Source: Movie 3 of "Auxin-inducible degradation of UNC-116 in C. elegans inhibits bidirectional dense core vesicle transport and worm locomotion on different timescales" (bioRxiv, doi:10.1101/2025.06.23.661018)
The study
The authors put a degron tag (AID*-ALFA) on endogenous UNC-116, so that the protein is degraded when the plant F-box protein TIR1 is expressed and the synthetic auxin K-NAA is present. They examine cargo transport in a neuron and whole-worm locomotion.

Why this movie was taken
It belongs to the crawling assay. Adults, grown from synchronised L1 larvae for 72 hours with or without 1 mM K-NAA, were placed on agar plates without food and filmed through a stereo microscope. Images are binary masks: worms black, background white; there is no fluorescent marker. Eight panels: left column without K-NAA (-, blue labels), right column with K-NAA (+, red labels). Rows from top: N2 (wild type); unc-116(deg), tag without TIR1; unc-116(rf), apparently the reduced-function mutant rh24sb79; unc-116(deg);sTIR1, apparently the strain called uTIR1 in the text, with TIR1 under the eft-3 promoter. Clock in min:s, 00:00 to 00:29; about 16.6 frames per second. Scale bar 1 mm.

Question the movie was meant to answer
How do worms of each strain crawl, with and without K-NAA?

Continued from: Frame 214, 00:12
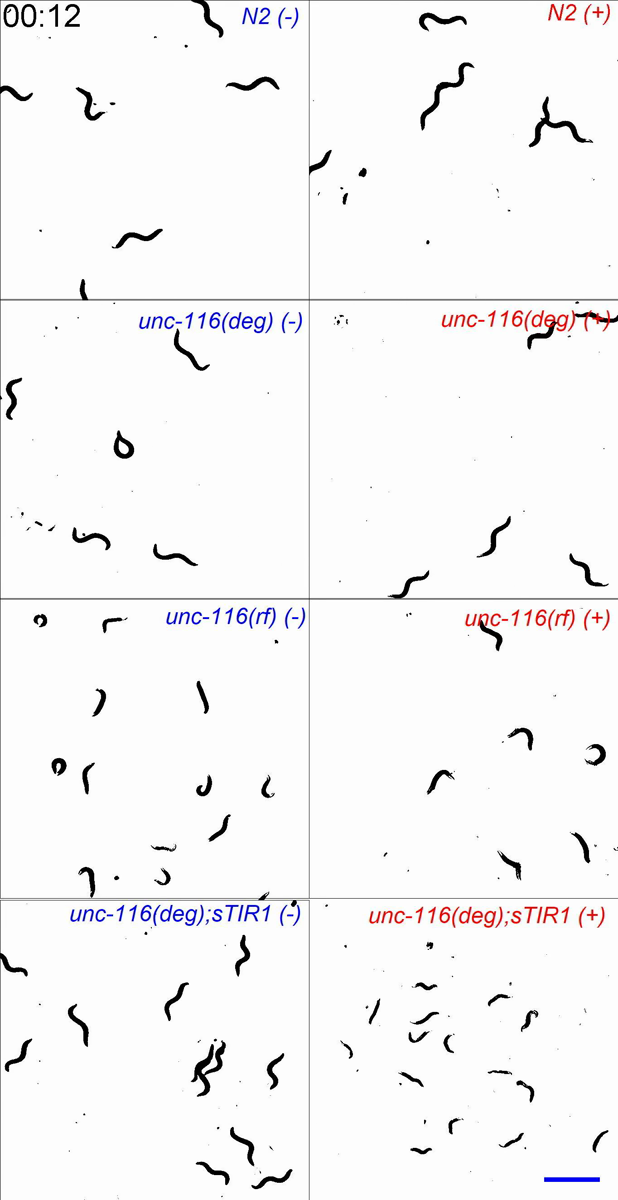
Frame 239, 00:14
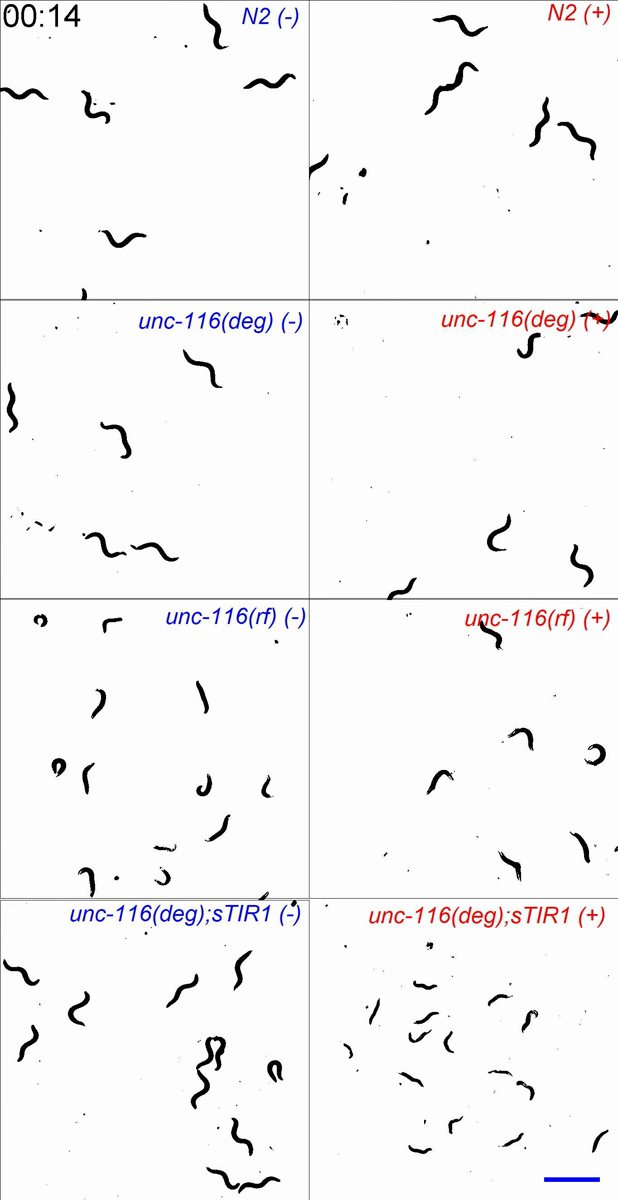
The tagged motor lets a worm release a full-body curl as readily as it forms one. In the looped unc-116(deg) worm without K-NAA, the head slides past the tail, leads out and bends to the opposite side, while the loop shrinks to a hook that stays almost fixed on the agar as the tail slides out. This is the forward exit from an omega turn, which leaves the worm on a new heading.

An untreated unc-116(deg);sTIR1 worm folds from an S into a tight hook, so TIR1 without auxin leaves enough UNC-116 for strong one-sided contraction. On K-NAA, two touching N2 worms separate, and an unc-116(deg) worm deepens an S into a C.

Most unc-116(rf) worms keep their hooks, now for about 14 s, and the K-NAA-treated unc-116(deg);sTIR1 worms still pass no visible wave. One treated worm begins to straighten a hooked end, much more slowly than its untreated sibling bends. Their contrast with untreated siblings points to auxin-triggered UNC-116 loss, though stunted growth remains a contributor.

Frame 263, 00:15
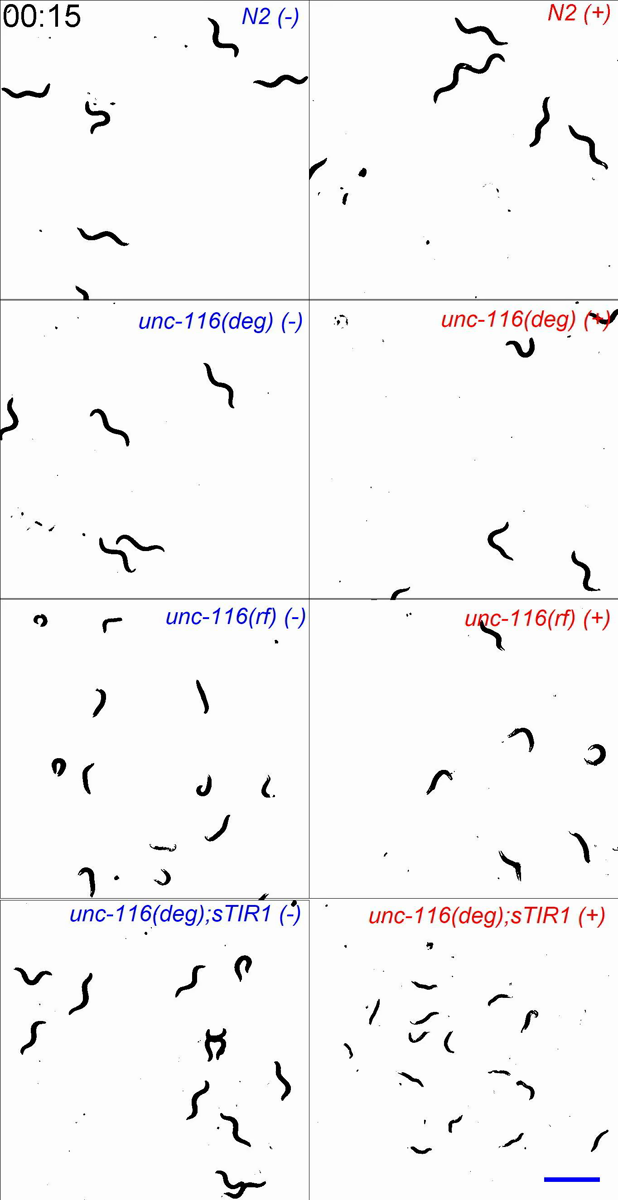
Untreated unc-116(deg);sTIR1 worms can release a deep bend as well as make one. The animal that had folded into a tight hook opens into an S within about 1.4 s, while a sibling folds from an S into a hook. TIR1 without auxin therefore leaves enough UNC-116 for bends to be reversed as well as formed.

The formerly looped unc-116(deg) worm without K-NAA has left its omega turn and crawls forward: its head swings from one side to the other, more than half a cycle, while the hook straightens at the tail. Two neighbours meet and overlap but keep undulating, and an untreated N2 worm advances about 0.35 mm. On K-NAA, an unc-116(deg) worm turns an S into an arch.

The unc-116(rf) worms, many still hooked after about 15 s, and the small K-NAA-treated unc-116(deg);sTIR1 worms stay in place. One treated worm carries its once-hooked end across to the opposite side, starting to turn a C into an S. That change takes seconds and moves nothing else, so bends can still reverse but are not relayed. The movie cannot place the defect in neurons rather than muscle, since eft-3-driven TIR1 is broadly expressed.

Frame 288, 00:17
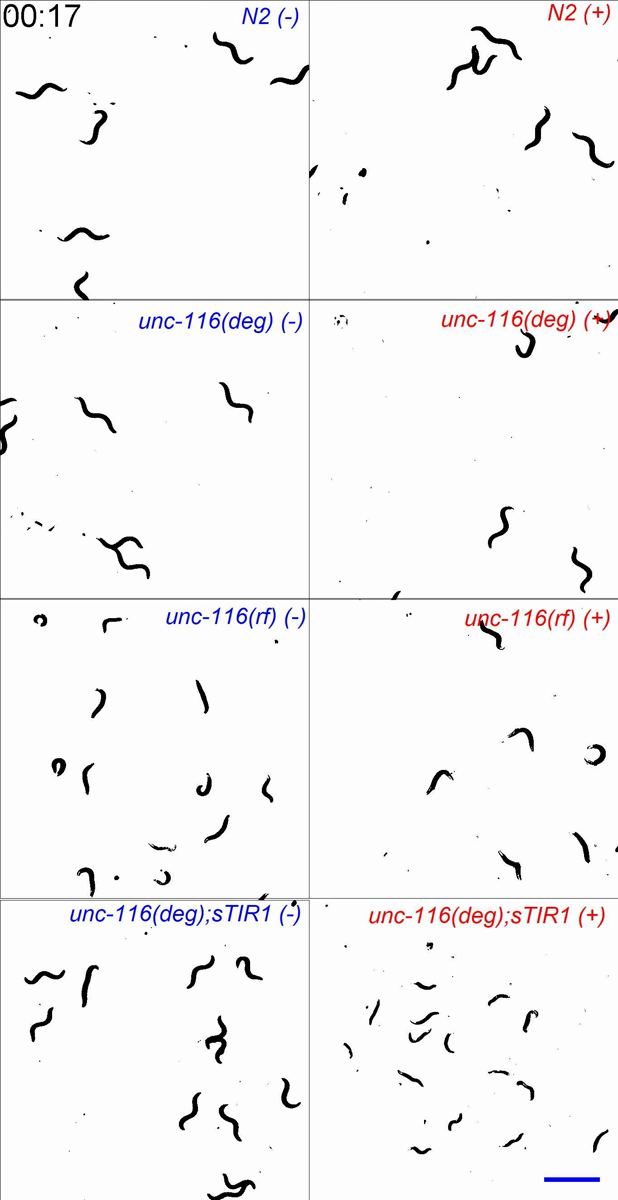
The tagged motor supports a crawling rhythm at least as fast as wild type. In an unc-116(deg) worm without K-NAA, the leading tip swings out to one side and curls back in about 1.6 s, and the body travels roughly 0.4 mm. The N2 worm measured earlier took about 1.8 s, though these are single animals. Two overlapping unc-116(deg) neighbours slide past each other in opposite directions, so contact does not interrupt their waves.

On K-NAA, one unc-116(deg) worm tightens a U into a nearly closed loop while another turns its arch into an S, so auxin leaves both deep bending and its reversal intact. An untreated unc-116(deg);sTIR1 worm likewise opens a hook into an S.

The unc-116(rf) worms have kept their places for about 17 s, roughly eight or nine healthy cycles, and most have kept their hooks. One without K-NAA now swings its hooked end toward the other side, and a small K-NAA-treated unc-116(deg);sTIR1 worm completes its slow change from C to S. Both groups therefore still bend, but over seconds, one end at a time, and no wave follows.

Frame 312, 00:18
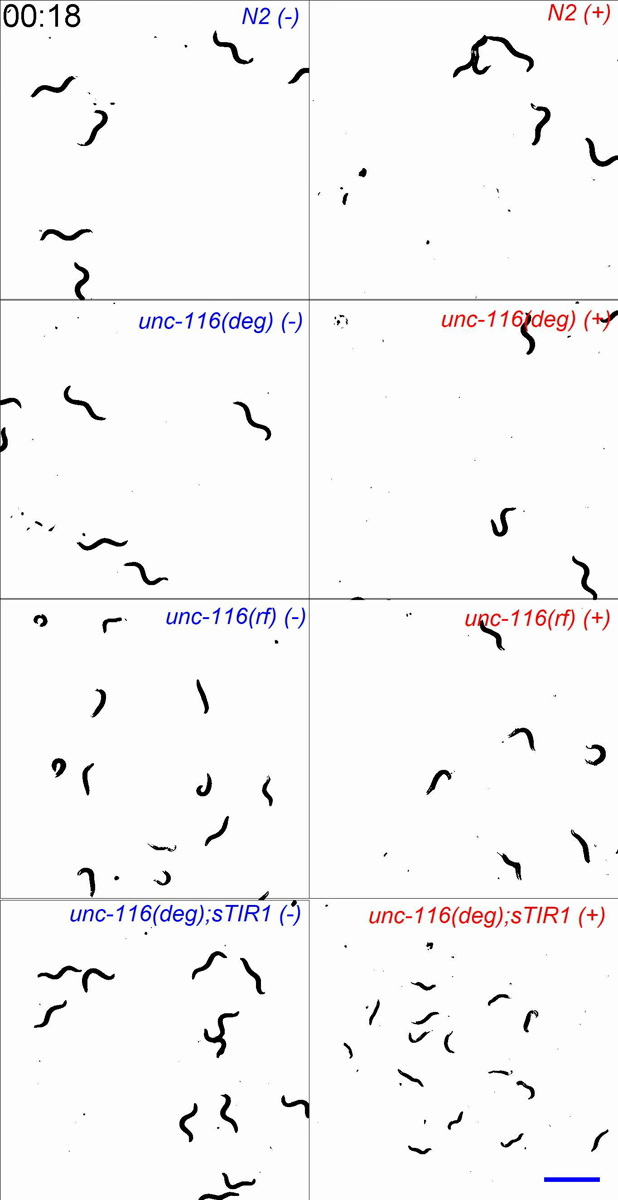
Unc-116(deg) worms on K-NAA can complete a deep curl and leave it. The worm that had tightened into a nearly closed loop opens into an S within about 1.4 s: one end pushes out with an opposite bend while the old curve shrinks toward the other end. Another folds its S into a hook. Tag plus auxin, without TIR1, therefore leaves both formation and release of bends working.

Without K-NAA, the two overlapping unc-116(deg) worms slide fully apart in opposite directions, and untreated N2 worms travel roughly 0.2–0.3 mm. An untreated unc-116(deg);sTIR1 worm opens its hook into an S, while a sibling bends from an elongated curve into an arch.

Most unc-116(rf) hooks and small K-NAA-treated unc-116(deg);sTIR1 postures barely change, though one unc-116(rf) worm bends its once-hooked end farther to the opposite side without moving off. The movie lacks worms with TIR1 and K-NAA but no tag, so it cannot exclude an off-target effect of that pair; immobility in the independent unc-116 mutant makes UNC-116 loss the likelier cause.

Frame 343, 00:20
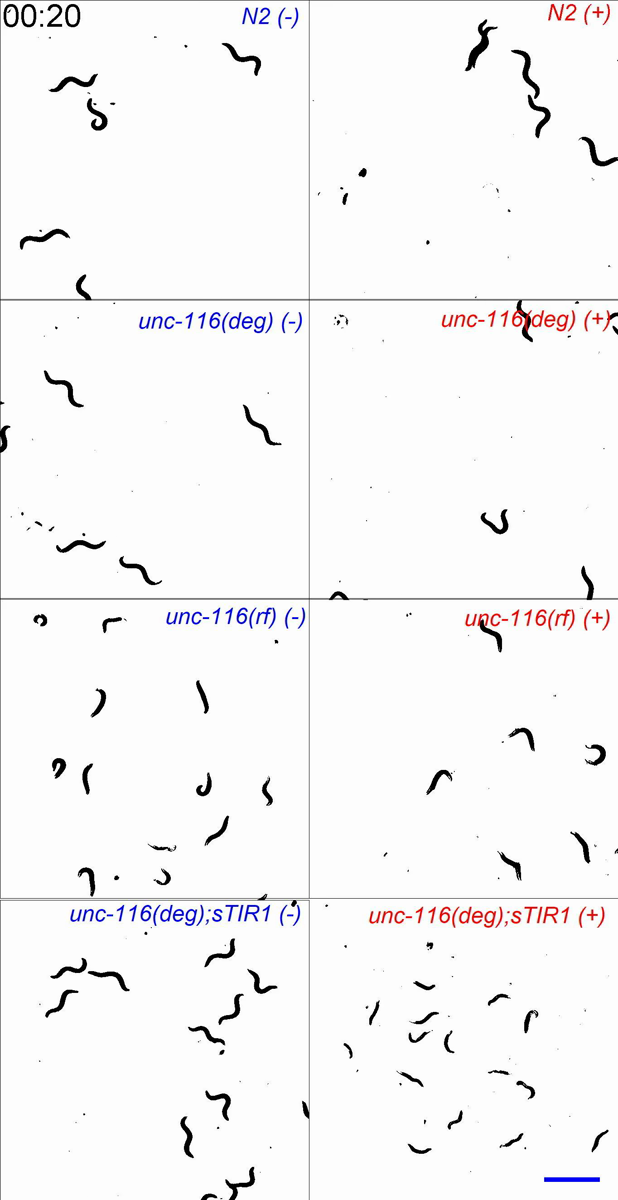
Untreated unc-116(deg);sTIR1 worms not only make and release bends but pass them along the body to travel. In one, the leading tip swings from one side to the other while the arch behind it shifts toward the tail, and the animal advances about 0.2–0.3 mm. That is roughly half a cycle in 1.4 s, slower than the N2 estimate of about 1.8 s for a whole one. One animal's pace varies too much to tell a mild auxin-independent loss of UNC-116 from ordinary variation. A sibling bends its front end into a hook that then begins to open, and two entangled siblings slide apart.

An untreated N2 worm ends a reversal of nearly 2 s and curls its head into a tight hook, probably starting an omega turn. On K-NAA, an N2 worm leads its arched body away from a cluster and down beside a neighbour, and an unc-116(deg) worm turns its S into a U with a fresh end bend.

The unc-116(rf) worms and the small K-NAA-treated unc-116(deg);sTIR1 worms still hold their places after about 20 s. The deficit therefore persists while untreated siblings pass several bends.

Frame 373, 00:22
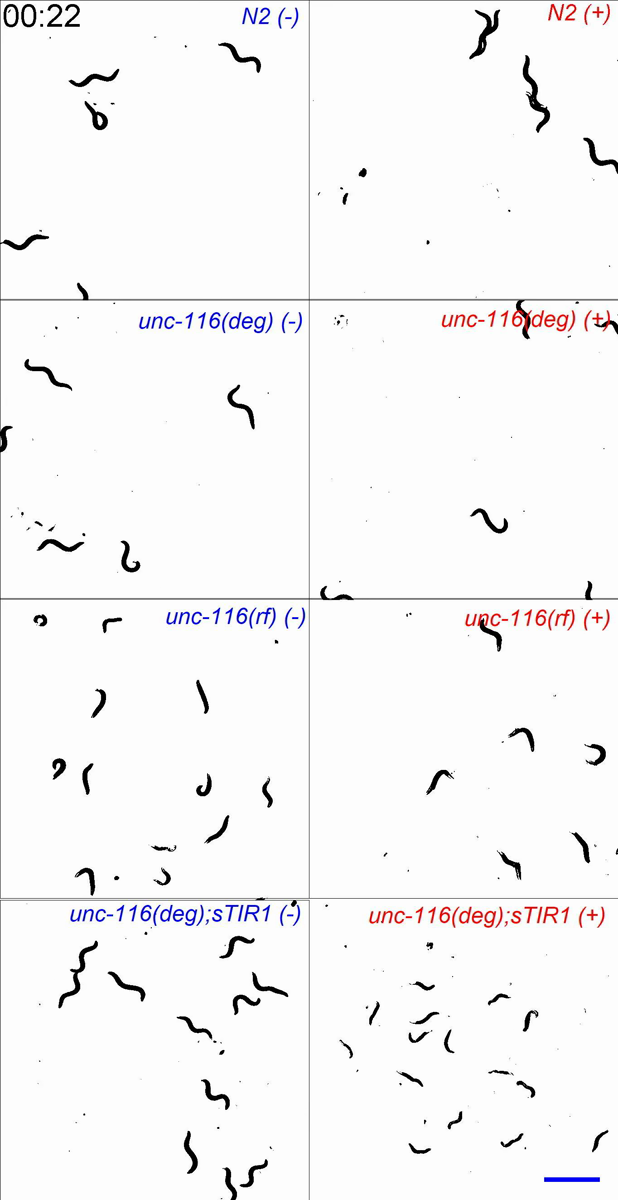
The tagged UNC-116 supports reversal as readily as forward crawling. Two unc-116(deg) worms without K-NAA slide backward along their own tracks, one by about 0.5 mm and the other by about 0.3 mm, with the tail leading and bending to alternate sides. The second then starts to hook its head, as if a turn will follow. A third crawls forward: its leading tip swings to one side and back, nearly a full cycle in about 1.8 s, while the body advances about 0.4 mm. That matches the N2 estimate, so the tag alone causes no obvious slowing.

The N2 worm without K-NAA that had hooked its head closes it into a loop. This supports an omega-type turn, though its exit has yet to appear.

On K-NAA, an unc-116(deg) worm opens its U into an S. Untreated unc-116(deg);sTIR1 siblings keep travelling, and one opens an arch into an S.

The unc-116(rf) worms and the small K-NAA-treated unc-116(deg);sTIR1 worms have stayed in place for about 22 s, roughly ten healthy cycles. Any remaining motor rhythm is therefore too slow or weak to travel.

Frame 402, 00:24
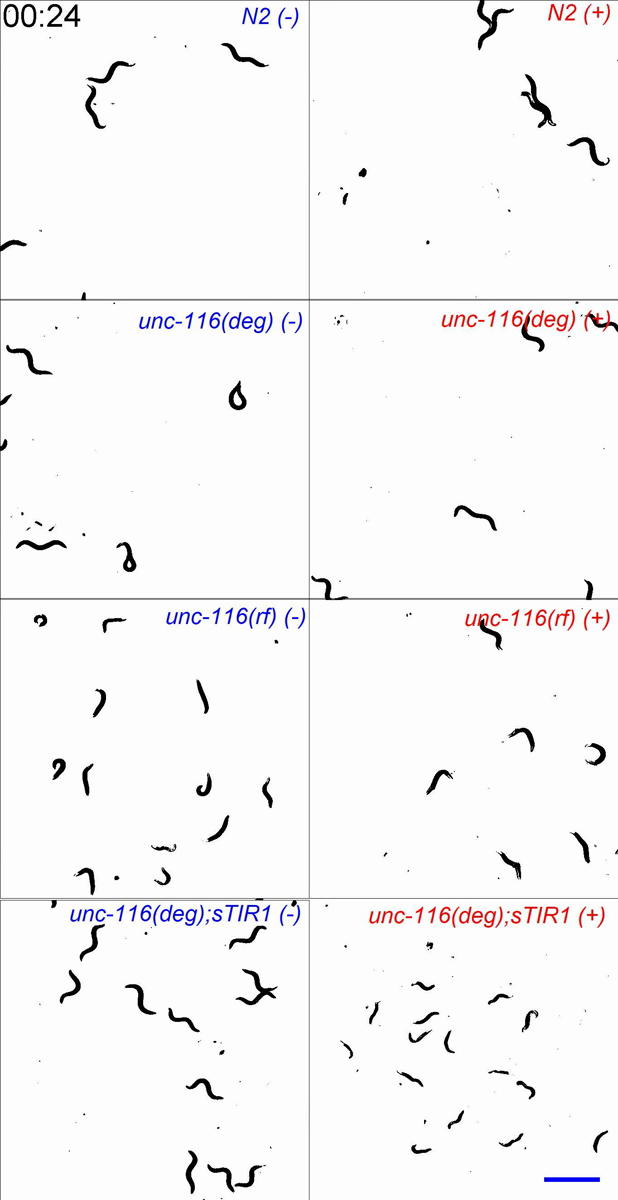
The tagged motor lets two unc-116(deg) worms without K-NAA make omega-type curls at nearly the same time, each after a reversal of about 2.6 s. In one, the lower end, which was trailing and is therefore the head, sweeps inward until an S closes into a loop, in about a second. In the other, an already hooked head closes the loop within about half a second; it slides past the tail and then emerges with an opposite bend, leaving the turn forward. Reversals followed by turns fit the local search described for worms taken off food, but these few animals give no turning rate.

The looped N2 worm without K-NAA opens into an S, supplying the exit missing earlier. On K-NAA, an unc-116(deg) worm flattens its S while advancing about 0.3 mm. Two touching untreated unc-116(deg);sTIR1 siblings separate.

Most unc-116(rf) hooks have now lasted about 24 s. One small K-NAA-treated unc-116(deg);sTIR1 worm curls up one end, yet neither group turns or crawls, so their deficit is not confined to forward propulsion.

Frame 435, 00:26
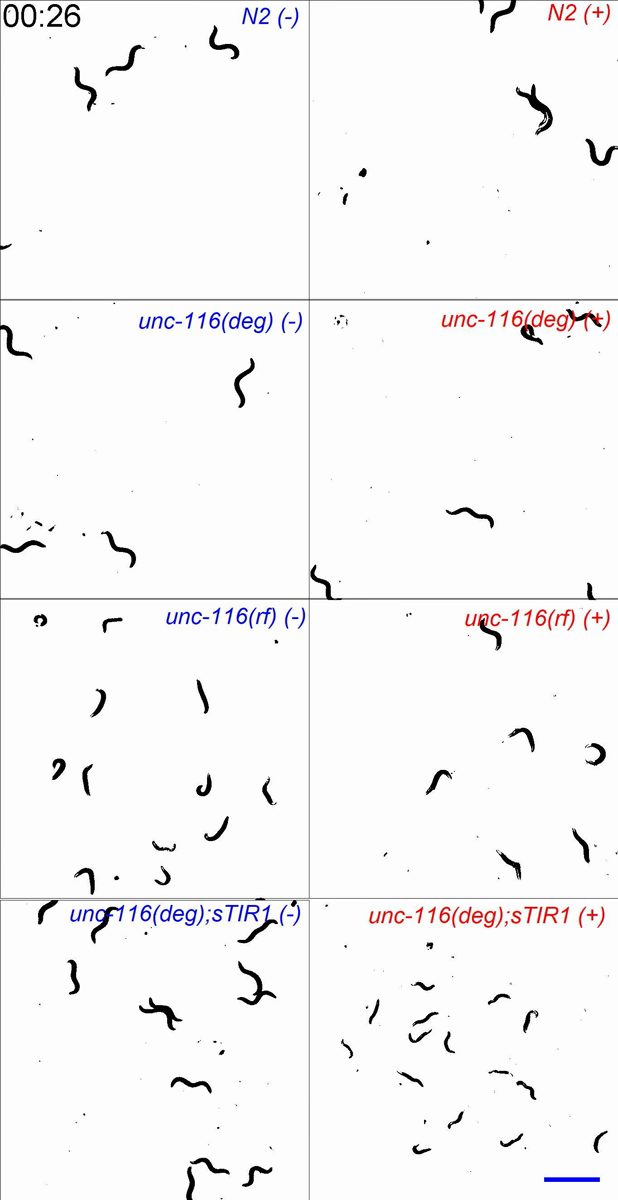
The tagged motor lets both looped unc-116(deg) worms without K-NAA leave their curls. In each, the head leads out and bends to the opposite side while the loop shrinks to a hook and then becomes part of an S. The lower worm is clear within about half a second; the other takes over a second. On K-NAA, an unc-116(deg) worm closes an S into a loop.

Two untreated unc-116(deg);sTIR1 siblings meet and one slides along the other, so both motor programmes and contact tolerance persist. One untreated N2 worm crawls forward about 0.4 mm, while another backs up a similar distance and then begins to hook its head, the same sequence of reversal and turn.

The unc-116(rf) worms still hold their places, but two without K-NAA clearly bend one end over about 2 s. Two small K-NAA-treated unc-116(deg);sTIR1 worms also change: one straightens a bent end and one tightens a curl. Some muscle activity therefore remains in both groups, but it stays local and moves no animal along.

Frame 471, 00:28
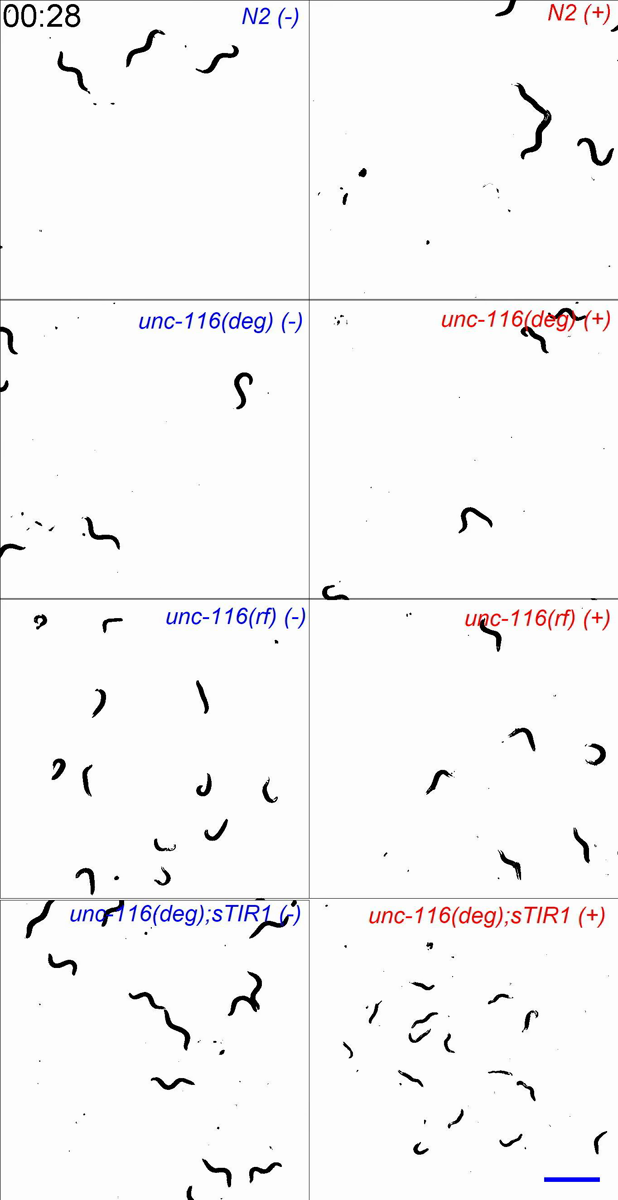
Untreated unc-116(deg);sTIR1 worms steer as well as crawl. One swings its leading tip aside until its S becomes a hook, then lays down an opposite bend while the rear is drawn round, turning its path roughly 90 degrees in about 2 s. Two overlapping siblings slide apart in opposite directions until they nearly meet end to end. Auxin alone leaves similar behaviour intact: overlapping N2 worms on K-NAA also slide apart, and the looped unc-116(deg) worm on K-NAA opens toward an S.

The untreated N2 worm that had been backing up folds into a deep hook and leads its head out toward its old rear, so brief deep bends again clear quickly.

In one of the two untreated unc-116(rf) worms, the lifted end bends further until the body is L-shaped; the other keeps its new hook. Neither bend travels along the body. These mutants and the small K-NAA-treated unc-116(deg);sTIR1 worms have now shown no travelling wave for about 28 s, or about 13 healthy cycles. This fits a lasting locomotor failure after UNC-116 loss, but cannot separate impaired neuronal transport from muscle or growth defects.

